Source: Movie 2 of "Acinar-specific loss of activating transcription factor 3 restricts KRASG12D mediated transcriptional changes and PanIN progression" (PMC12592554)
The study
The authors ask what the stress-response transcription factor ATF3 does in the epithelial cells of the mouse pancreas when these carry the cancer-driving mutation KRAS G12D. They compare cells and tissue with and without ATF3.

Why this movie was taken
It is one of three movies of pancreatic acinar cells (the enzyme-secreting cells) cultured in collagen, one per genotype: wild type, KRAS G12D with ATF3, and KRAS G12D without ATF3. This one shows APK cells: germline Atf3 deletion plus KRAS G12D switched on by tamoxifen in adult mice. Cells were isolated 22 days after tamoxifen began. There is no fluorescent marker; the image is greyscale transmitted light (the paper's matching stills are phase contrast). Single panel, field 10.28 x 8.19 mm, scale bar 2.40 mm. The printed clock runs from 0 to 3 d 12 h; the frame count suggests about 6 h between frames, but the paper does not state the interval for acinar movies.

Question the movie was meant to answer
Do these acinar cells change in form or arrangement during several days in collagen, and if so how and when?

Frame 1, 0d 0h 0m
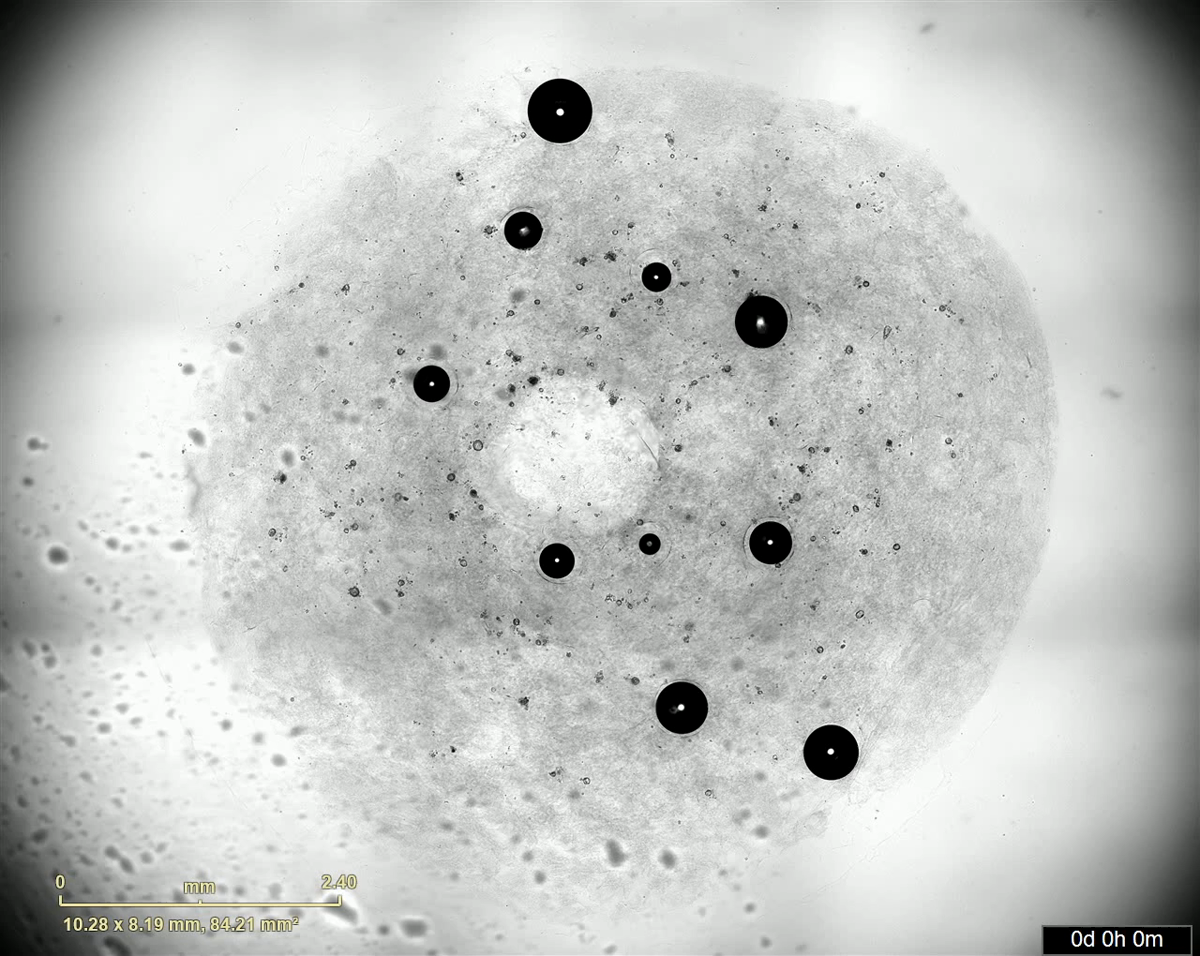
Acinar cells make and secrete digestive enzymes. In the pancreas they sit in small clusters, the acini, with zymogen granules packed at the apical side facing a narrow shared lumen. Transcription factors such as PTF1A and MIST1 maintain that state. Under injury or strong RAS-MAPK signalling, acinar cells can lose it and become duct-like, a process called acinar-to-ductal metaplasia (ADM). In collagen, ADM typically turns solid clusters into hollow, epithelium-lined cysts over several days. KRAS G12D favours this switch, and ATF3, induced by cell stress, can help repress the acinar programme. These APK cells carry the oncogene but lack ATF3, so the movie asks whether KRAS can still drive the change without it.

At time zero the cells are mostly dispersed through the collagen as small, compact, dark clusters and single bodies, roughly 50 to 100 µm across, as expected for freshly isolated acini. Their density probably reflects light-scattering granules and tightly packed cells. A few are rounder with pale centres, which could be early lumens, perhaps from ADM begun in the mouse, or simply edge contrast at this magnification. No large cysts are evident; the big black discs with bright centres are air bubbles. Blurred bodies beyond the gel's edge lie out of focus and cannot be assessed.

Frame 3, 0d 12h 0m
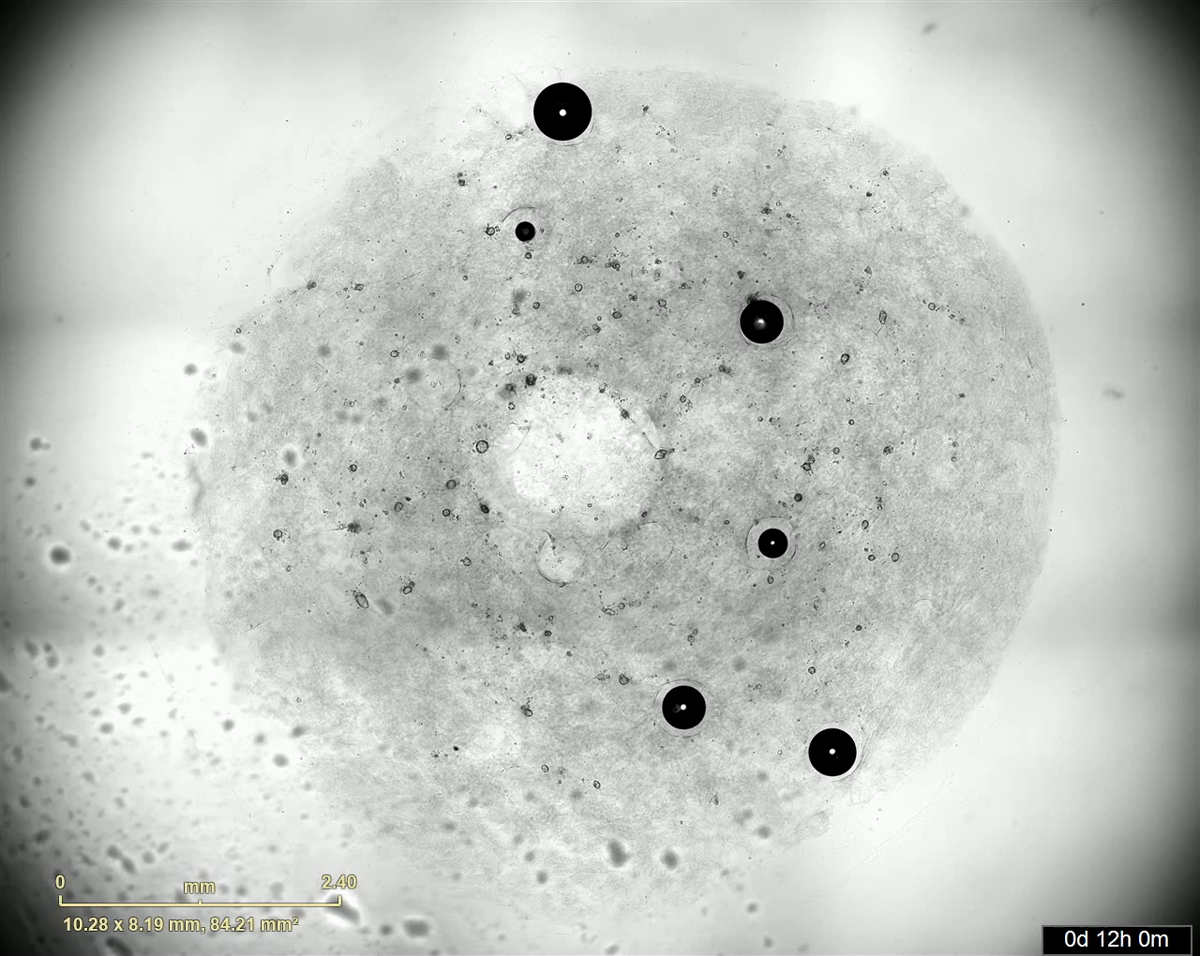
The APK cells are organising into rounded, probably hollow epithelial structures, and the change has already begun by 6 h. Several clusters that were solid and dark at the start have pale centres by then, and pale-centred rings roughly double in number by 12 h. The rings also enlarge: one beside the clear central area grows by about a tenth to a fifth in width, and a smaller dark neighbour opens from about 80 to 100 µm. This is early for full ADM in collagen, where KRAS G12D explants are typically scored for ducts after 5 to 7 days (PMC3281025), so cells primed by 22 days of KRAS G12D in the mouse probably contribute. Underneath, cells are likely repolarising, losing granules and pumping fluid into a shared lumen; swelling or focus could also brighten centres, and duct identity cannot be read without markers.

Some clusters are motile as well. One just outside the clear area hollows by 6 h, then moves about 150 µm toward it by 12 h, trailing a dark tail, while specks beside it stay put. The many tiny specks, single cells or debris, do not become fewer. The air bubbles shrink as gas dissolves, leaving circular outlines in the collagen that are not cysts.

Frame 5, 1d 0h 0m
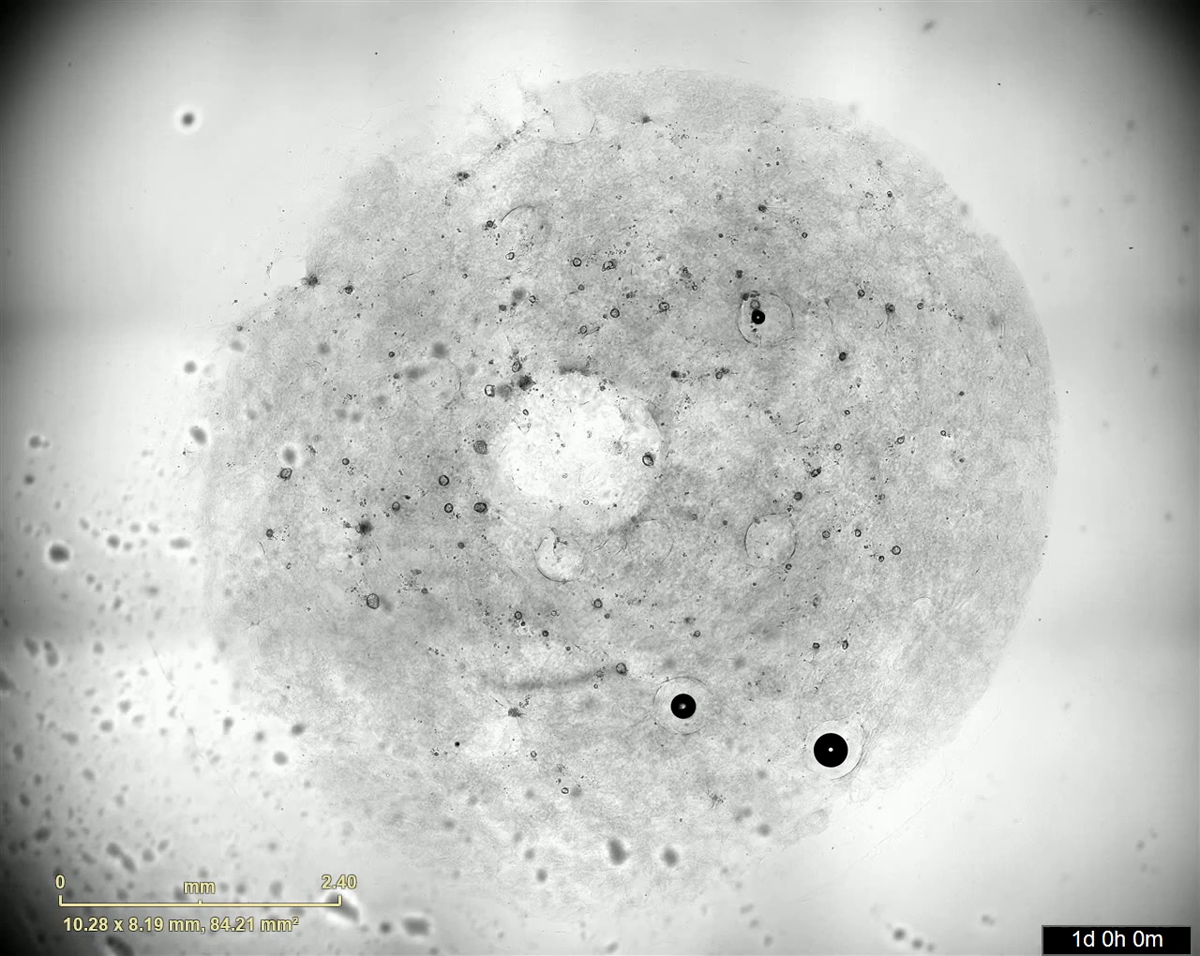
The APK clusters keep rounding up, and several rings still enlarge modestly. An elongated hollow cluster in the lower left of the gel becomes a rounder ring, mostly so by 18 h, and its narrow width grows from about 90 to 130 µm. Several clusters toward the opposite edge now read as small rings. Cells probably pull together through cadherin junctions and cortical actomyosin while fluid secretion expands a lumen in some. Early ADM would fit, but so would reaggregation and repair after isolation.

Ring formation is neither uniform nor steady. The ring beside the clear area, crisp and pale-centred at 18 h, is greyer and loses its sharp rim by 24 h; it may be flattening, collapsing, filling with shed cells, or leaving the focal plane. The ring that had been moving toward the clear area now lies just inside it, roughly 100 µm further on, although the surrounding gel shifts only about 20 µm, so this is probably cell migration rather than gel relaxation.

The first clear traction appears too. The cluster at the notch in the gel's edge nearly triples its dark area, becomes spiky by 24 h, and the collagen beside it is pulled clear. A few other clusters stay dense and irregular.

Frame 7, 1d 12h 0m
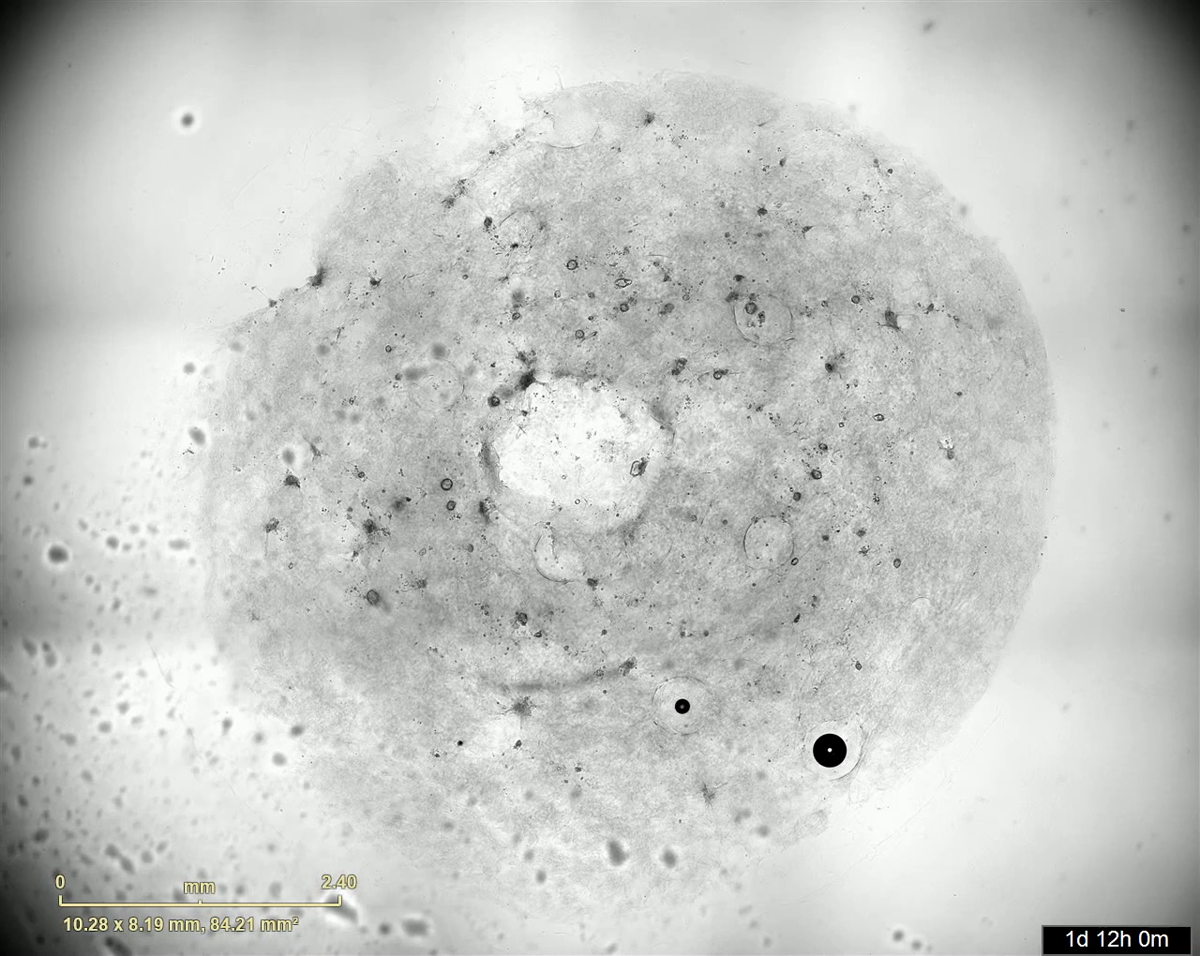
Many APK clusters now stop rounding up and start to pull on and spread into the collagen. Pale-centred rings fall to roughly a third of their number at 24 h, and several become angular, dark and spiky with short processes. The ring beside the clear area, already dulled at 24 h, breaks into a ragged patch by 30 h and by 36 h is spread along the border as a grey sheet, so one former ring becomes part of the lining there. The ring inside the clear area takes a different course: by 30 h it is a larger, thin-walled, irregular outline attached to a dark tail, and by 36 h it is angular but still pale-centred. A few round rings persist, notably the pair beside the clear area, so the response is mixed.

Cells are probably gripping collagen through integrins and extending actin-rich protrusions, which KRAS signalling can promote. The clear area's outline turns more polygonal with dark, thickened edges, and the spiky cluster at the gel's notch keeps growing as it draws the edge inward, both consistent with traction. Lumen collapse, cell death or contaminating stellate cells or fibroblasts could contribute. The smooth ring stage was therefore transient for many clusters, rather than steady progress toward cysts; neither form alone establishes duct identity.

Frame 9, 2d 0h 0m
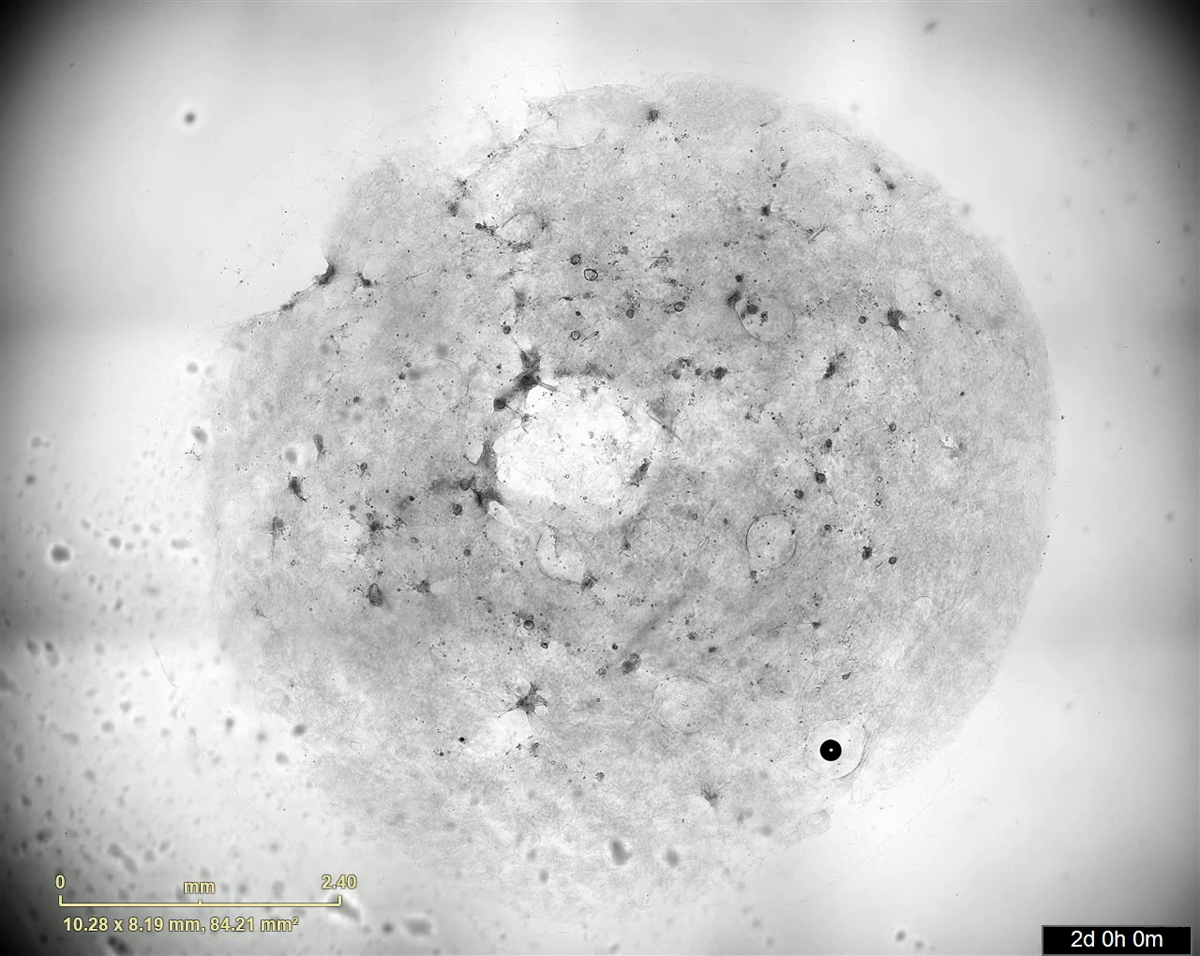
The APK clusters shift further from smooth rings toward motile, contractile groups that remodel the collagen. The ring pair beside the clear area loses its pale centres by 42 h; by 48 h one of them has stretched toward the border and its dark body abuts the growing mass there, so it is probably joining it. The ring inside the clear area elongates with its centre still pale at 42 h, then becomes a dark, ragged body by 48 h. Lumen collapse is likely, though focus may contribute to the pair's blurring.

Above the clear area a pale, pointed ring travels toward a round neighbour, closing their spacing from about 460 to 180 µm in 12 h, while other rings nearby shift far less. A hollow group can thus move through the gel, roughly 20 µm per hour, without first losing its pale centre.

Along the clear area's border, cells or cell-laden collagen thicken into dark masses, whose darkest area about doubles; fine processes reaching into the clear area become stouter by 48 h. Actomyosin pulling through integrins would bundle collagen this way and bring cells together; proteases may help open the pale notches at the edge. Partial EMT-like behaviour, fibroblast contamination or failing cysts remain possible.

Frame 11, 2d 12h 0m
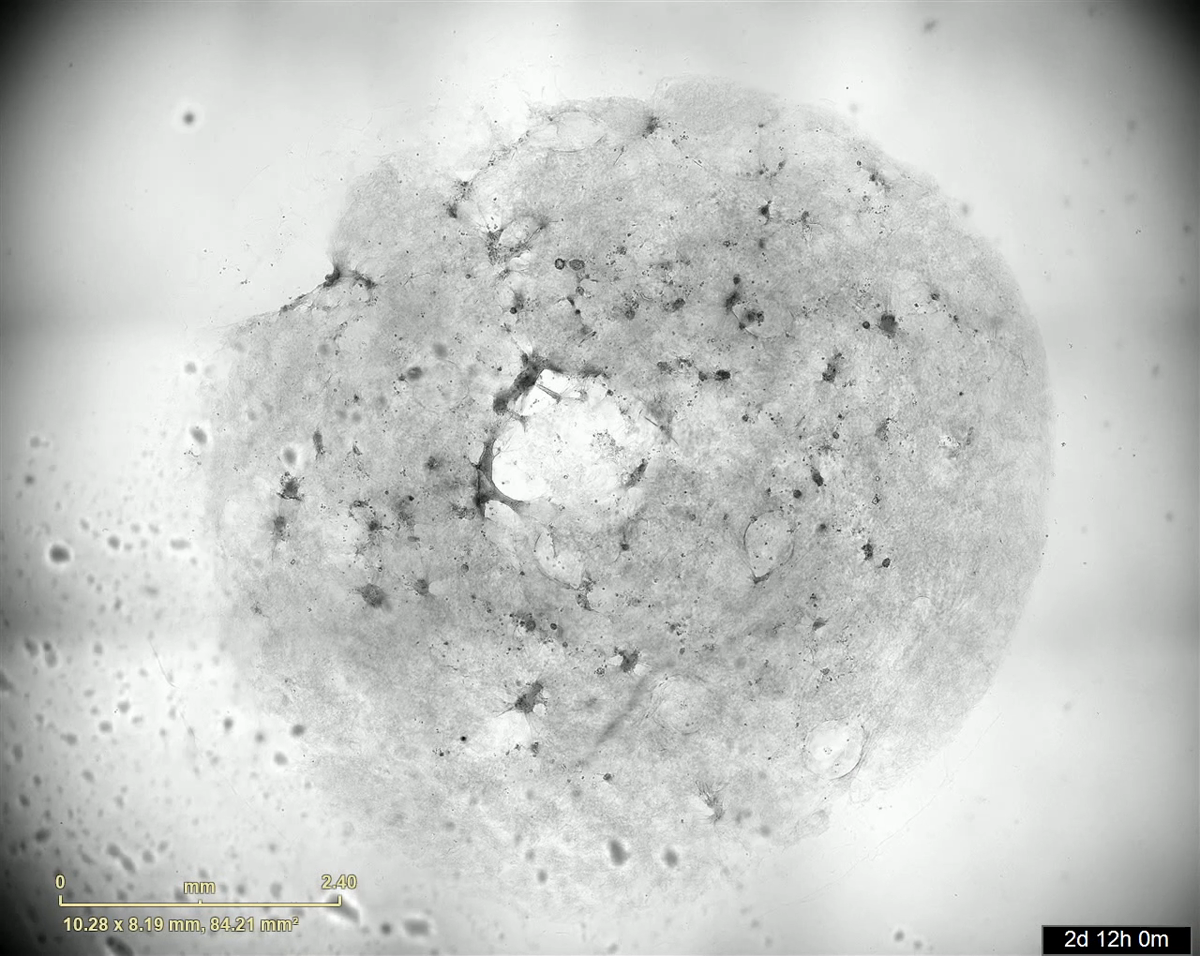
The APK cells keep contracting against the collagen and joining into cords rather than enlarging into cysts. By 54 h the ragged dark masses beside the clear area have merged into a smooth, concave band, darker still by 60 h; the body that lay against it is no longer separate, and a short strut now projects from its lower end. A taut arc between anchored clusters is what shared actomyosin tension would produce, though compacted collagen may form much of the band. Clean-edged bright holes open where the band pulls away from the thin sheet beside it. Two clusters at the gel's notch also become bridged, and a former bubble outline is drawn to a point at an attached cluster.

Pulling continues although the last bubble is gone by 54 h, which weakens bubble dissolution as the main cause. The upper margin of the gel beside a spiky cluster also recedes by a little under 0.1 mm.

The two rings above the clear area touch at 54 h but do not fuse; by 60 h they lie side by side, and the larger one has lost its pale centre while its partner keeps one. Another ring below the clear area darkens too. Specks around a few clusters could be dying cells or cells dispersing.

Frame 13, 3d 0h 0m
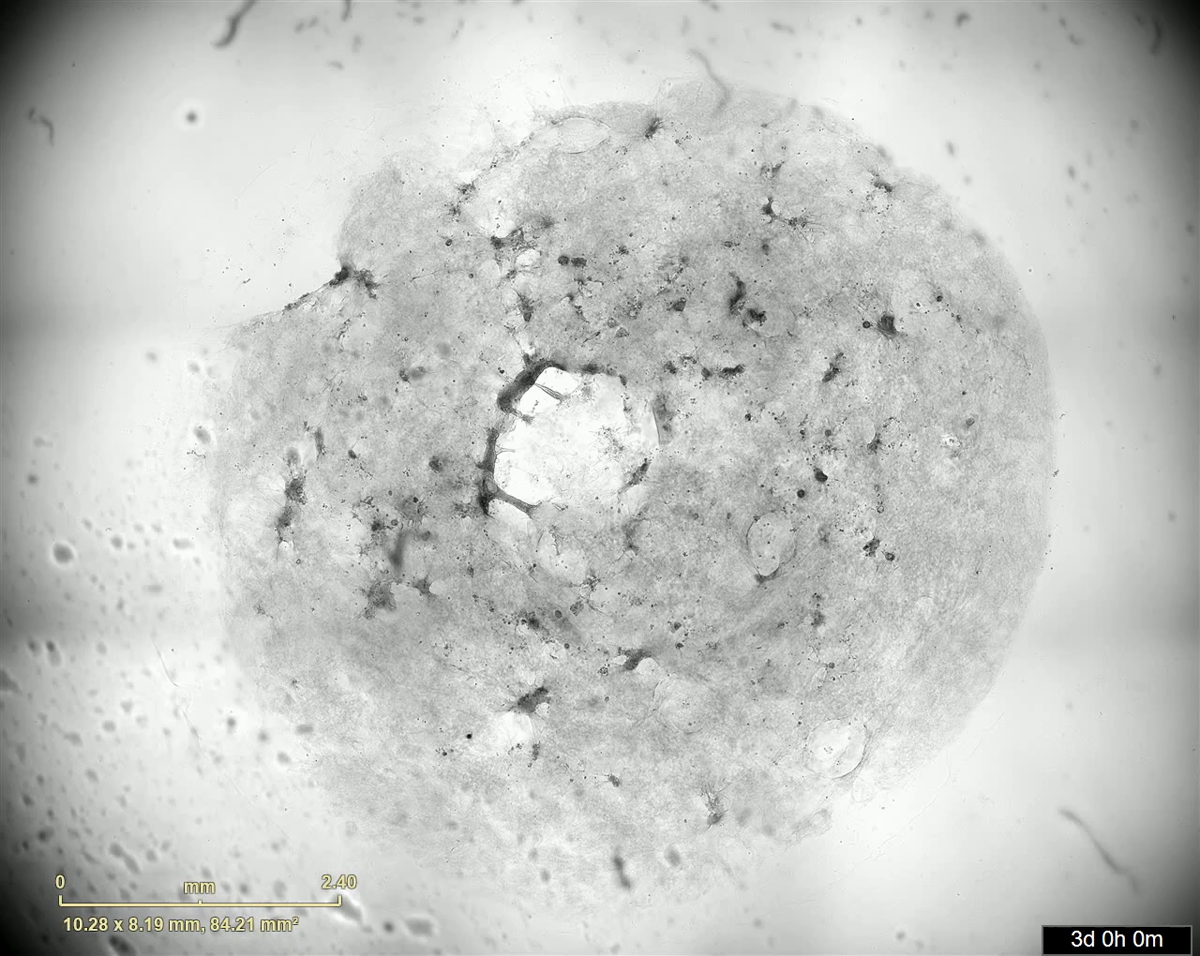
The APK cells continue remodelling the matrix and assembling into cords, with no sign of a return to cyst growth. Beside the clear area the concave band darkens and thickens, most of this by 66 h, and the strut at its lower end lengthens and separates from the collagen beneath it, leaving a clean gap. The two stouter strands that cross from the band toward the thin central sheet were already there at 48 h and stay in place as the holes around them widen, so they look like anchored cords of cells and stretched collagen rather than new protrusions; a finer process from the middle of the band is newer. Elsewhere, two clusters near the gel's left edge become linked end to end and the cluster at the base of the lower gel elongates, so cords form away from the clear area too.

The cluster at the notch is drawn roughly 0.1 mm further into the gel with the edge it holds, while most of the outer margin hardly moves, so traction remains local.

The ring pair above the clear area is dark by 66 h, including the partner that was pale-centred at 60 h, and stays so at 72 h. Lumen collapse or cell filling would fit, though focus could contribute. Fibroblasts remain an alternative source of the spiky cords.

